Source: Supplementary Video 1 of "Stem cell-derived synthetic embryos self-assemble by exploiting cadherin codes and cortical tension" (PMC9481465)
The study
The authors mix three mouse stem cell lines, embryonic stem (ES), trophoblast stem (TS) and extraembryonic endoderm (XEN) cells, as a single-cell suspension in small wells. They study how adhesion molecules (cadherins) and cell mechanics affect what the mixture does; the cultures are called ETX.

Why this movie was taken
It is the basic time-lapse of an ETX culture from seeding. It appears to be the standard mixture, with no knockdown, overexpression or drug mentioned. One round microwell fills the view, with parts of neighbouring wells at the edges. The image is greyscale transmitted light with no visible fluorescent marker, so the three cell types are not labelled. The methods describe time-lapse imaging in hydrogel microwell dishes with a 20x objective at 37 °C. The printed clock runs from 00:00:00 to about 103 h 20 min. The caption gives a 10 min interval, but about half the frames may be duplicates, so distinct images may be about 20 min apart. No scale bar is given.

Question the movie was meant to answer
What do the seeded cells do over about four days, and how do their arrangement, size and shape change?

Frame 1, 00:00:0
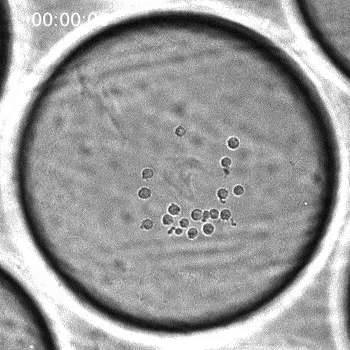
The culture brings together the stem cell counterparts of the three lineages of the mouse blastocyst: ES cells for the epiblast, TS cells for the trophoblast and XEN cells for the primitive endoderm. In the embryo and in published ETX cultures, epiblast-like and trophoblast-like compartments come to lie side by side beneath an endoderm layer. Sorting of this kind is thought to depend on each cell type's cadherins, which set how strongly it holds its neighbours, and on actomyosin cortical tension, which sets how far a contact can spread. Hydrogel wells generally offer cells little to grip, so cell-cell adhesion should dominate. The experiment asks whether these cells, starting without any imposed order, can aggregate, arrange themselves and grow.

At time zero the cells are still essentially a suspension that has settled on the well floor. Roughly 18 cells are rounded up, as expected when cortical tension acts without spread adhesions, and most stand alone. Several touch in a loose arc, but each keeps its round outline, so any junctions are at most nascent. Small ragged bodies beside some cells are probably blebs or fragments from dissociation. Without labels, and with sizes overlapping, I cannot assign lineages; so few founders also means the starting ratio probably varies between wells by chance.

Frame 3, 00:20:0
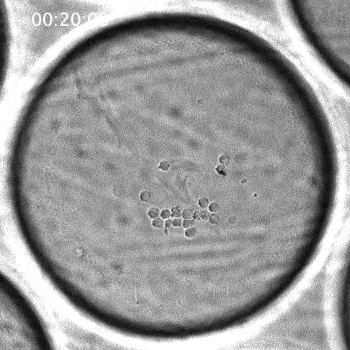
The founders are being brought together, the first step towards an aggregate. About 15 cells now lie side by side in a compact raft roughly two rows deep, where the earlier arc had gaps, while a pair and a few single cells remain outside. Matching individuals across the gap is uncertain, but some outlying cells must have moved several cell diameters in 20 min. That is fast for crawling on a poorly adhesive floor, so settling, rolling down a slightly concave base or fluid drift probably did most of the gathering.

Within the raft, some neighbours meet along straighter edges, although most outlines stay round. Cadherins on apposed membranes can bind within minutes, so early junctions may be holding cells that passive transport delivered, but crowding alone could look similar. The contacts have not spread enough to hide cell boundaries, so the raft has not compacted. Nothing yet indicates sorting by lineage.

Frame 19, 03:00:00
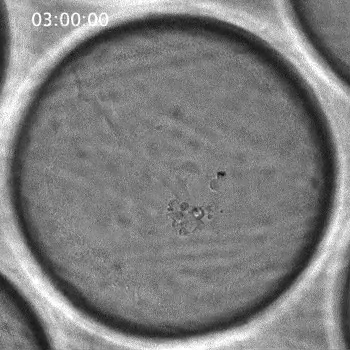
The founders are pulling together from a loose raft into a small clump. Most of the gathering happens by about 1 h 40 min to 2 h: the raft narrows to roughly two-thirds of its width, and the two nearby single cells are no longer seen apart, so they probably joined. After that the clump stays about the same size, but its outline and the positions of its cells keep changing, which suggests weak contacts that still break and reform.

Several cells now overlap, and a few bright ones probably sit above the focal plane. Settling on a nearly flat floor would favour a single layer, so this piling suggests cadherin adhesion with cortical contraction, although a concave base could also heap cells. Rounded outlines and gaps persist, so I see no compaction; softer focus also blurs boundaries. Small bodies around the clump could be blebs or dying cells. One round cell remains outside beside a dark, probably dead body. Lineage sorting cannot be judged.

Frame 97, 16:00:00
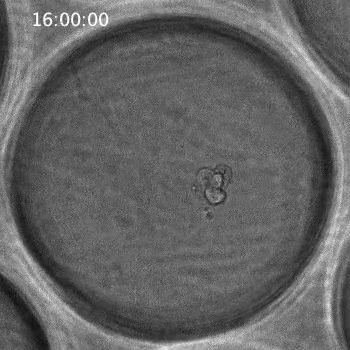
The aggregate is turning loose contacts into cohesive ones, and it takes in the last outlying cell. Until about 7 h the cells stay mostly rounded and keep changing places. From about 11 h part of the clump has a smooth shared outline, and by 16 h there are a few smooth lobes, some wider than a single founder, with few internal boundaries visible. This looks like the start of local compaction: cadherin junctions probably spread while cortical tension falls at contacts and stays high on the free surface. The clump is no larger than at 3 h, so tighter packing and cell loss together appear to outweigh any division.

The outlying cell barely moves until 14 h, but it is not inert. By about 5 h its outline encloses or overlies the dark body, so it may have engulfed dead material, and between about 9 and 13 h it repeatedly pushes out and withdraws a bright rounded bleb, a sign of an active cortex that has not settled into contacts. Between 14 and 16 h the clump reaches it, and both cell and dark body end up in the aggregate; separate small bodies stay behind on the floor. Traction through a new contact could have closed the gap, but drift is possible. The lobes differ in brightness, which may reflect height as much as lineage, so sorting remains unproven.

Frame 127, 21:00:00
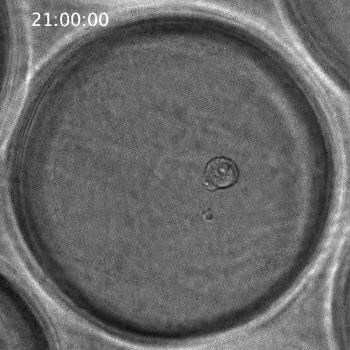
The aggregate completes the compaction that began locally, and its separate lobes coalesce into one nearly spherical body. At 16 h 40 min the lobes are still distinct and have changed places, so they were joined but mobile. They merge between about 17 h 40 min and 18 h 40 min, and by 19 h 20 min one smooth outline encloses them, which then holds with small adjustments. Lobes rounding up over 2 to 3 h resemble fusing liquid drops. Cadherin contacts probably expand as cortical tension falls there, while actomyosin tension on the free surface pulls the whole toward minimal area.

The overall footprint has not grown, so rearrangement explains the change better than proliferation. A small bulge remains on one flank at 21 h, either a poorly integrated cell or a dying one being extruded. The fragments on the floor stay put, so the aggregate moves independently of them. Bright internal spots could be dying cells, vesicles or small spaces. One smooth surface shows cohesion, but lineage sorting inside is still unresolved.

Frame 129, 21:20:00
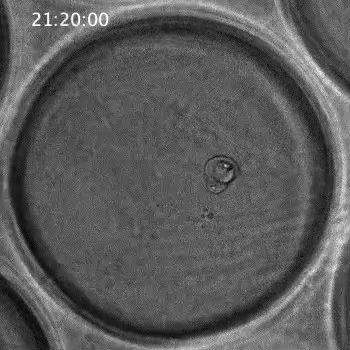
The aggregate stays cohesive and about the same size, but it is not one uniform mass. The flank bulge now stands out as a rounded lobe with its own outline, and inside the main body a curved boundary sets a brighter rounded domain, off-centre, apart from a paler margin. The focal plane has probably shifted, since the well wall and floor fragments also look different, so the internal boundary may be newly visible rather than newly formed.

The lobe's rounder shape fits a cell or small group whose cortical tension still resists spreading against its neighbours, or one being extruded; rotation of the aggregate could also bring it into profile. The inner domain could be a cell group that coheres more strongly than its surroundings, as differential adhesion would predict, but overlapping lobes or a fluid space are equally possible. My earlier statement that compaction was complete was therefore too strong: the outer surface had smoothed, but separate units persist. Lineage remains unassigned.

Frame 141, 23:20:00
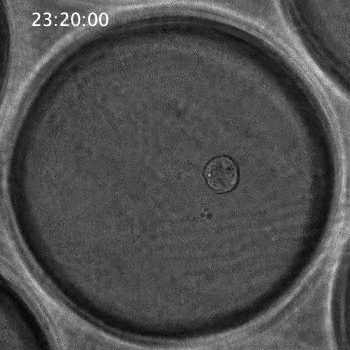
The aggregate goes through another round of remodelling and ends as a rounder, more evenly cohesive body. The flank lobe is not shed. It flattens by 21:40, the surface turns lobed again at 22:00 to 22:20, and between 22:40 and 23:20 the bulges are drawn into one nearly circular outline. Cells are therefore probably still exchanging neighbours while cadherin contacts spread and surface actomyosin tension pulls the whole round. Transient bulges could also be cells rounding up for mitosis, or lobes carried into profile as the aggregate turns.

No new fragment appears outside, which weakens my extrusion idea for the bulge. The bright inner domain breaks into changing compartments within 20 to 40 min and is gone by 23:20, so it was probably not a stable sorted core, although focus may contribute. The footprint has grown little at most, so remodelling still outweighs visible growth. Since an earlier smooth outline became lobed again, this rounding may also be reversible.

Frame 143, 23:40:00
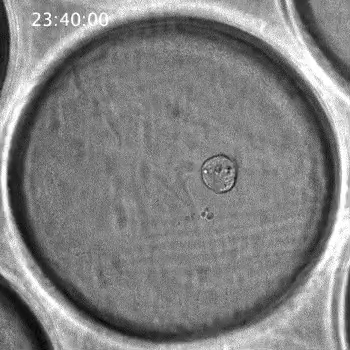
The aggregate keeps its rounded, cohesive form over these 20 min, with no measurable growth, so the cell contacts and surface tension that rounded it up are holding. The outline is only slightly flatter on the side away from the bright spot, a change no larger than its usual small adjustments. The aggregate and the floor fragments stay almost in place, and no cell leaves or joins.

The interior now looks uneven: a smooth region meets a granular one along a thin line running down to the surface, with several dark spots above. Illumination and focus changed between the frames, so this contrast is probably newly visible rather than newly formed. The line could be a junction between neighbouring cells or cell groups, and the granular side could hold vesicle-rich or stressed cells. A lineage boundary is possible but cannot be shown without labels. My description of a "more evenly cohesive body" at 23:20 therefore fits the outer surface, not necessarily the interior.

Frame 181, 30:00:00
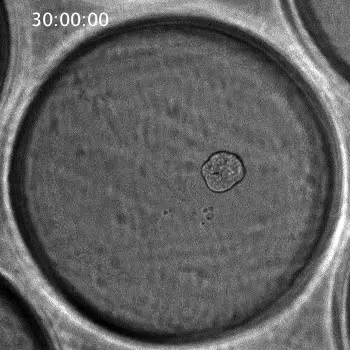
The aggregate begins to gain area while its surface stays mechanically active. Its footprint is roughly a quarter to a third larger than at 23:40, the first clear increase since compaction. Division now probably outpaces cell loss: mouse ES cells commonly double in about 12 h, so growth on this scale over 6 h is plausible. No division is resolved, however, and flattening or a turn that presents a broader side could contribute.

The cells do not hold the earlier round form. Pale bulges overlap the edge at 26:00 to 26:40, a notch indents one flank at 28:00, the body is nearly triangular at 29:00, and shallow lobes remain at 30:00. Growing or dividing cells probably push out the surface while cortical tension and cadherin contacts draw it back in. Small particles at the margin at 26:00 could be blebs or extruded debris. A dark internal spot seen from then on may be a dying cell or a crevice. No sorted layers are evident.

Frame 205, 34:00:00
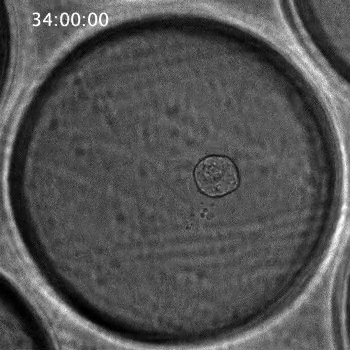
The aggregate shifts from pushing its surface out to smoothing it, while growing little. The shallow lobes present at 30 h are mostly gone by 32 h, and the near-round outline then holds, ending slightly squared. Cortical tension and cadherin contacts have probably drawn the bulging cells in. The footprint gains only about 5 to 10%, close to measurement error, so the faster expansion before 30 h may have partly reflected flattening or turning rather than division alone.

The dark internal slit fades and reappears, is clear at 32:40 and 33:20, and is absent at 34 h. A persistent crevice or dying cell passing through focus as the aggregate turns would fit. A round granular patch now lies off-centre, possibly a cell group or early cavity, but one frame cannot establish either, or sorting.

Between 33:20 and 34 h the aggregate shifts by nearly a fifth of its diameter while the main fragment cluster stays put, so it is not firmly anchored. Smaller particles nearby also move, so not all debris is stuck to the floor, as I implied earlier.

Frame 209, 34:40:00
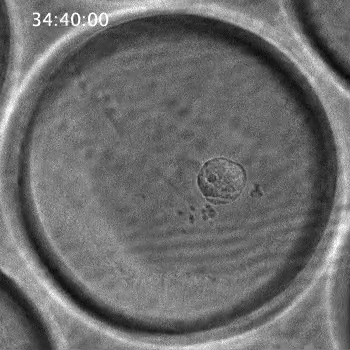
The aggregate stays cohesive and close to round, with at most a small rearrangement of its surface cells on the flank near the floor fragments. An indentation seems to cut into that flank at 34:20, but that image is badly degraded just there, so I would not count it as a real loss of the smooth surface. By 34:40 the outline is nearly round and a thin arc marks off a shallow cap at the same site. The cap could be a cell flattening over its neighbours as contacts spread, or a fold seen edge-on as the aggregate turns.

A fragment cluster appears beside the opposite flank only at 34:40. The well wall looks similar at 34:20 and 34:40, so focus alone is an unlikely cause; cells may have shed dying material, or debris may have drifted in or come from beneath. The dark round internal spot could be a dying cell or vacuole. The slightly larger footprint arises too fast for growth, and it accompanies a focus and illumination change just after 34 h, so it does not show swelling either.

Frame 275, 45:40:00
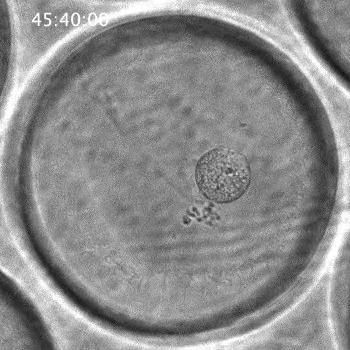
The aggregate moves from repeated remodelling to steady growth in a stable round form. At 36:40 it is still lobed and slightly elongated, but it rounds up by 40 h and its outline stays smooth in the later views to 45:40. Its footprint grows by about a third, mostly after 36:40. A rough sphere would gain about 1.6 times its volume, so division with cell growth probably outpaces loss, although no mitosis is resolved and swelling could add. Keeping a near-circular outline while enlarging makes flattening or turning a weaker explanation than it was before 34 h. Strong cadherin contacts and even surface tension probably absorb new cells without lasting bulges.

The interior stays granular, with dark spots that may be dying cells or vacuoles and change as the aggregate turns or focus shifts. No cavity, layer or lineage boundary is evident. The fragment cluster beside the far flank is gone by 36:40, so it was loose debris, whatever its origin; the remaining fragments gather beside the aggregate.

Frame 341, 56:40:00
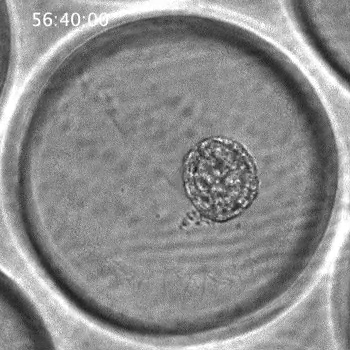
The aggregate moves from growing as a plain sphere to growing with an organised margin. It barely enlarges until 47:20 and stays round and finely granular to 49:20. One flank is then uneven at 51:20 and 53:00, the interior coarsens, and by 56:40 the body is a smooth, slightly elongated oval. Its footprint has about doubled, mostly after 51:20. If it is roughly as deep as it is wide, its volume has nearly tripled, which is fast for division alone at a 12 h doubling time, so swelling, fluid uptake or flattening probably contributes.

At 56:40 an inner contour follows the surface around much of the body, separating a thin rim from a coarser core. This is the first good sign of an outer cell layer. In published ETX cultures XEN cells form such an envelope and lay down basement membrane, so XEN cells enclosing ES and TS cells is plausible, but unlabelled optics could also outline a curved edge. The coarse core could reflect cell groups, vacuoles or small spaces; no clear cavity or ES-TS boundary is visible.

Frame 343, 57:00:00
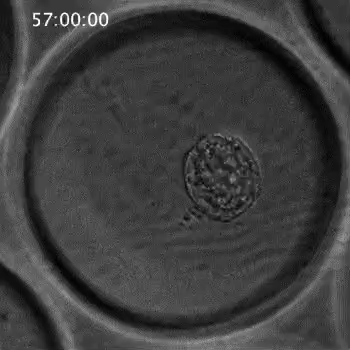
The aggregate does not visibly reorganise over these 20 min: it keeps the same size and smooth, slightly elongated oval, so neither the growth nor the swelling suggested earlier adds a measurable amount on this timescale. Its surface cells hold a continuous outline, and the fragments beside it stay in place.

The thin margin is still separated from the coarser core, most clearly along the flank near the fragments and round the adjoining end, although illumination and probably focus have changed. That persistence modestly favours a real outer cell layer, as XEN cells would form in published ETX cultures, but a curved edge can also give a double contour. On the opposite flank the margin is harder to follow, so a complete envelope is not shown.

The core's granules look rearranged and smoother patches lie among them. Cell movement or a slight turn could contribute, but the imaging shift is enough to explain this, so I would not call it a cavity or lineage sorting.

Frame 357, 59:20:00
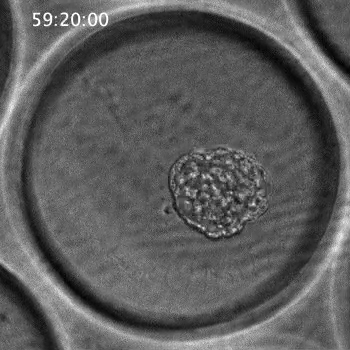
The aggregate changes pose, roughens its surface and widens, all faster than growth allows. Its footprint wavers within about a fifth until 58:40, including a dip of about a tenth at 58:00, then climbs in steps to end roughly a third larger than at 57:00. About 30% of rise in the 80 min after the dip is too fast for division. The long axis also swings round and the body shifts by nearly a fifth of its diameter toward the fragments, some of which disappear from view. Turning to present a broader side could therefore contribute, but the dip and recovery fit equally well with the tissue losing and regaining fluid or tension. My earlier size increase by 56:40 may likewise include orientation or swelling.

An inner contour is clear along the far flank at 58:00, where it was hard to follow before, which modestly strengthens the case for a wider outer layer. By 59:20 it is clearest on the fragment side, while the opposite flank is beaded and notched, probably by bulging surface cells. The coarse core could be cells or vacuoles; neither cavity nor lineage sorting is shown.

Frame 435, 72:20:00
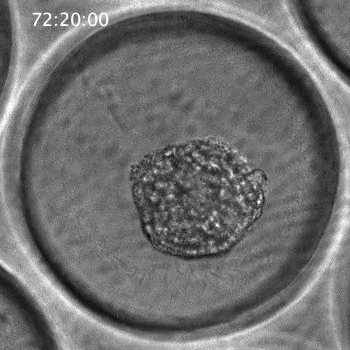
The aggregate grows, but in a sawtooth: it expands over one to several hours and then shrinks abruptly. The widening reached by 59:40 is lost by 60:00, when the footprint falls about 15%. It recovers and overshoots by 61:20, loses about 15% again by 61:40, and drops by roughly 10% at 64:20 and 67:40. The largest loss, about a fifth, comes between 70:00 and 70:40. Each drop is too fast for cell death, and each recovery too fast for division. Fluid held among the cells or under an outer layer, gained slowly and lost suddenly, would give this pattern; surface actomyosin could squeeze it out. Published ETX-like structures can inflate [PMC7883308], and blastocysts can collapse spontaneously [PMC10546075], but no fluid space is resolved here, and changes in depth could also contribute.

Underneath, net growth is real: the footprint ends about 1.75 times its 59:20 value. If depth kept pace, volume would be roughly 2.3 times larger, just over one doubling in 13 h, as division with cell growth could supply.

The outline is angular at 63:40 and 66:00 and rounder by 68:00. A thin rim is still traceable along part of the margin at 72:20, consistent with a XEN-like outer layer, but the opposite side is ragged, so an envelope remains unproven. A clear, rounded protrusion on one flank could be a swollen or poorly integrated cell, or a bleb. Fragments shift with the aggregate's edge, so some are probably attached to it. No lineage boundary is evident.

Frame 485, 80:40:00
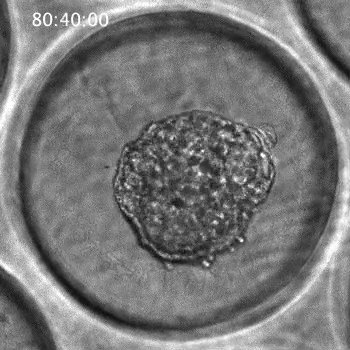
The aggregate keeps enlarging through surges and sudden reversals. It holds its size to 73:40 and broadens to 75:40, then loses about 16% in two steps, at 76:00 and 76:40. It recovers within an hour, slips by nearly a tenth at 78:00, expands most between 78:00 and 79:40, and drops about a tenth again by 80:00 before growing back. Its footprint ends about 1.5 times larger, and volume nearly doubles if depth kept pace. Division and cell growth could supply that over 8 h, but not the reversals. Their repetition, with the body keeping its orientation, makes chance turning a weak explanation; slow fluid uptake followed by leakage, or a contractile episode that expels fluid, fits better, though no fluid is labelled.

At 76:40 and 78:00 a pale rim follows most of the margin, and it remains clear along much of it at 80:40. Recurring across poses and on several sides, this is the best evidence yet for an outer layer, plausibly XEN-derived, though not proof of a complete envelope. Smooth gaps beneath the rim at 76:40 could be clefts or small fluid spaces, but no lasting cavity follows.

Small round bodies collect on one surface from about 76 h, perhaps blebs or shed cells. Shallow indentations now separate a broad part from a narrower one, which might reflect unequal cell groups, but no ES-TS boundary is visible.

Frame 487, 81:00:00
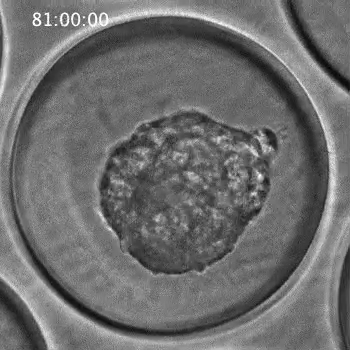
The aggregate keeps its shape and cohesion over these 20 min, so its cell contacts are holding, while the protrusion on its upper right flank becomes more distinct. That protrusion was a pale, rounded swelling beside the margin. It now has a dense cap and a narrower junction with the body, and reaches slightly farther out. A cell or small group that has not spread into the surface could look like this, as could a swollen or dying cell being pushed out. Fine wisps beyond it may be thin cell processes or debris.

The footprint appears about a tenth larger, but focus and illumination changed too, so I would not count this as growth. The same shift probably explains why the pale rim is now hard to trace and the small bodies on the lower surface are less distinct; losing them from view is not evidence that an outer layer broke down. Smooth and granular regions in the core show no convincing cavity or ES-TS boundary.

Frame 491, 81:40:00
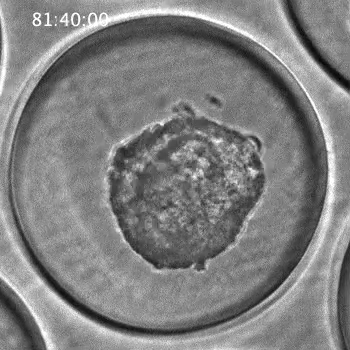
The aggregate contracts abruptly. It is slightly larger at 81:20, then loses roughly a fifth of its footprint by 81:40, too quickly for cell death alone. A small knob on the lower margin and the upper right protrusion stay on the same flanks, so a large turn is less likely than real shrinkage. Surface actomyosin contraction, perhaps with fluid leaking from internal spaces, probably explains it, as with the reversal at 76:40, although tilting could contribute.

The protrusion rounds up on a narrow neck at 81:20, then shortens to a low bump. It may have been partly drawn in or broken off. Two small bodies now lie beyond the upper margin, possibly shed cells or debris left behind as the surface withdrew.

A curved boundary separates an outer granular band from the core along the upper left, clearer from 81:20 and marked by a smooth arc at 81:40. This supports internal compartments, perhaps with a narrow cleft, but neither their lineages nor a complete envelope can be shown.

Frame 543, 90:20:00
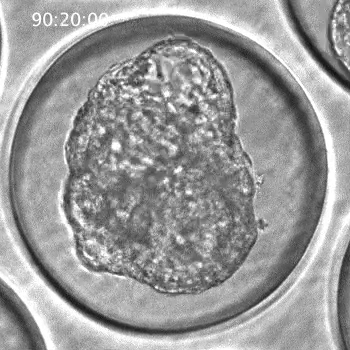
The aggregate changes from a compact, nearly round body into an elongated one with two broad regions, while it repeatedly swells and collapses. It expands by almost half from 81:40 to 84:00, then loses about a third of its footprint within 20 min, the sharpest collapse so far. The outline draws in all round and surface landmarks stay on the same flanks, so turning cannot explain it. Cells themselves cannot lose volume that fast, so fluid probably left internal spaces, driven or helped by surface contraction, unless the tissue grew taller. Smaller losses of about 10 to 15% follow at 85:20 and 88:00, each regained. The footprint ends roughly twice its 81:40 area, which outpaces division alone, so refilling or flattening probably adds to growth.

A curved boundary encloses a rounded domain near the protrusion and persists after the collapse. By 87:20 a band separates its coarse texture from a finer domain at the opposite end, and at 90:20 shallow waists lie between the two regions. This is the strongest sign yet of sorting into cell groups with different adhesion and tension. ES- and TS-derived compartments are plausible, but which is which cannot be told.

Clear spaces beneath the rim beside the protrusion from 86:00 suggest fluid pockets. The rim now follows much of the margin, supporting a XEN-like outer layer. The protrusion rounds up again from about 82:20 and later merges into the flank, so it had not broken off.

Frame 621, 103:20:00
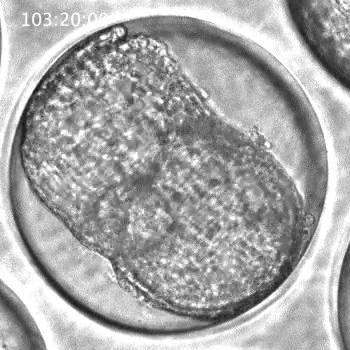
The aggregate resolves into two large, rounded cell compartments and grows until the well confines it, but two more collapses interrupt that growth. Between 90:20 and 91:00 it loses about a quarter of its footprint, with both regions drawing in, and it has only partly recovered by 92:40. It then swells until both ends press against the wall at about 98:00 to 98:20, shrinks by about 17% and pulls back from it by 99:40, and reaches it again by 103:20. The repetition again fits fluid being gained slowly and lost suddenly, with contraction possibly helping. The well does not simply hold the tissue, since it can withdraw, but at full size the wall probably helps set its shape and orientation. The footprint ends about 1.4 times its 90:20 value, consistent with division plus growth over 13 h.

At 92:40 three regions show: a cap of large rounded, vesicle-like bodies, the domain beneath it and the opposite domain. My two-region description at 90:20 was therefore too simple. A dark band between the two domains lasts to the end, with shallow waists flanking it. This persistence strengthens the case for sorting, with cells holding their own kind more strongly than across the boundary. Side-by-side ES- and TS-derived compartments enclosed by XEN cells are described in ETX cultures [PMC6353907] and are likely here, but the identities are unknown.

The cap shrinks and is no longer distinct by 101:20, perhaps because its fluid spaces collapse or cells fill them. A rim wraps much of the domain opposite the cap, plausibly XEN-derived, but a full envelope and central cavity remain unproven.

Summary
Cells from three stem cell lines build one tissue by adhering, compacting, growing and apparently segregating. About 18 rounded founders gather within 20 min, probably by passive transport, and pile into a clump by 3 h. From about 11 h contacts spread. Lobes fuse into one smooth body between 17 h 40 min and 19 h 20 min, although bulges return at 22 h before it rounds again. Cadherin adhesion working against cortical actomyosin tension probably drives this, but neither is measured here.

Net growth is small until after 23 h, then clear to 30 h and strong after about 37 h. From about 58 h it becomes a sawtooth: the tissue expands for one to several hours, then loses roughly 10 to 35% of its footprint in 20 to 80 min, and expands again. Footprint still rises roughly 13-fold from 21:20 to 72:20, and about 50-fold by 103:20. An outer rim, plausibly XEN-derived, is suggested at 56:40 and recurs from 72 h. The tissue elongates after 84:40 and ends as two rounded compartments joined across a dark band, pressed against the well wall. ES and TS compartments are likely but unlabelled.

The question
The movie answers it partly. It clearly shows scattered cells (0 h) becoming a clump (3 h), a compact body (19:20 to 23:20), a growing rounded mass (34:40 to 72:20) and an elongated two-part structure (90:20 to 103:20). Size and outline can be followed throughout, and size does not rise smoothly in the second half, so two time points alone can mislead. Footprint ignores depth, and turning or focus can mimic change. Arrangement is less certain. The persistent band and waists from 90:20 to 103:20 show two compartments, and the rim at 76:40, 80:40 and 103:20 supports an outer layer. Without labels, the movie cannot show which lineage occupies which place, when sorting began, whether the envelope is complete, or what cadherins contribute.

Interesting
1. The aggregate collapses and re-expands at least a dozen times between about 58 and 100 h. Clear losses come at 60:00, 61:40, 70:40, 76:40, 81:40, 84:20 (about a third in 20 min), 91:00 and 99:40. Fluid-filled spaces sealed by an outer layer may fill slowly and then leak or be squeezed by surface contraction. Inflated ETX-like structures [PMC7883308] and spontaneously collapsing blastocysts [PMC10546075] are known. I am confident that the footprint shrinks, less so of the cause, because depth and fluid are not seen. Volume imaging with a fluid dye and a myosin reporter, with and without blebbistatin, would test this.

2. The aggregate gains little size for about 23 h, then grows fast. If depth kept pace, volume from 34:40 to 72:20 would double in about 9 h. Early cell loss could offset division, and later swelling could add to it. The lag is fairly secure, the volume rate is not. Nuclear counts with death and mitosis reporters would separate these.

3. The tissue ends wedged across the well, so confinement may influence its axis and final shape. Elongation started before wall contact, and the tissue first spans the well at about 98 h, pulls back by 99:40 and returns, so the well is probably not the initial cause. My confidence is low. Different well diameters, with lineage labels, would test it.

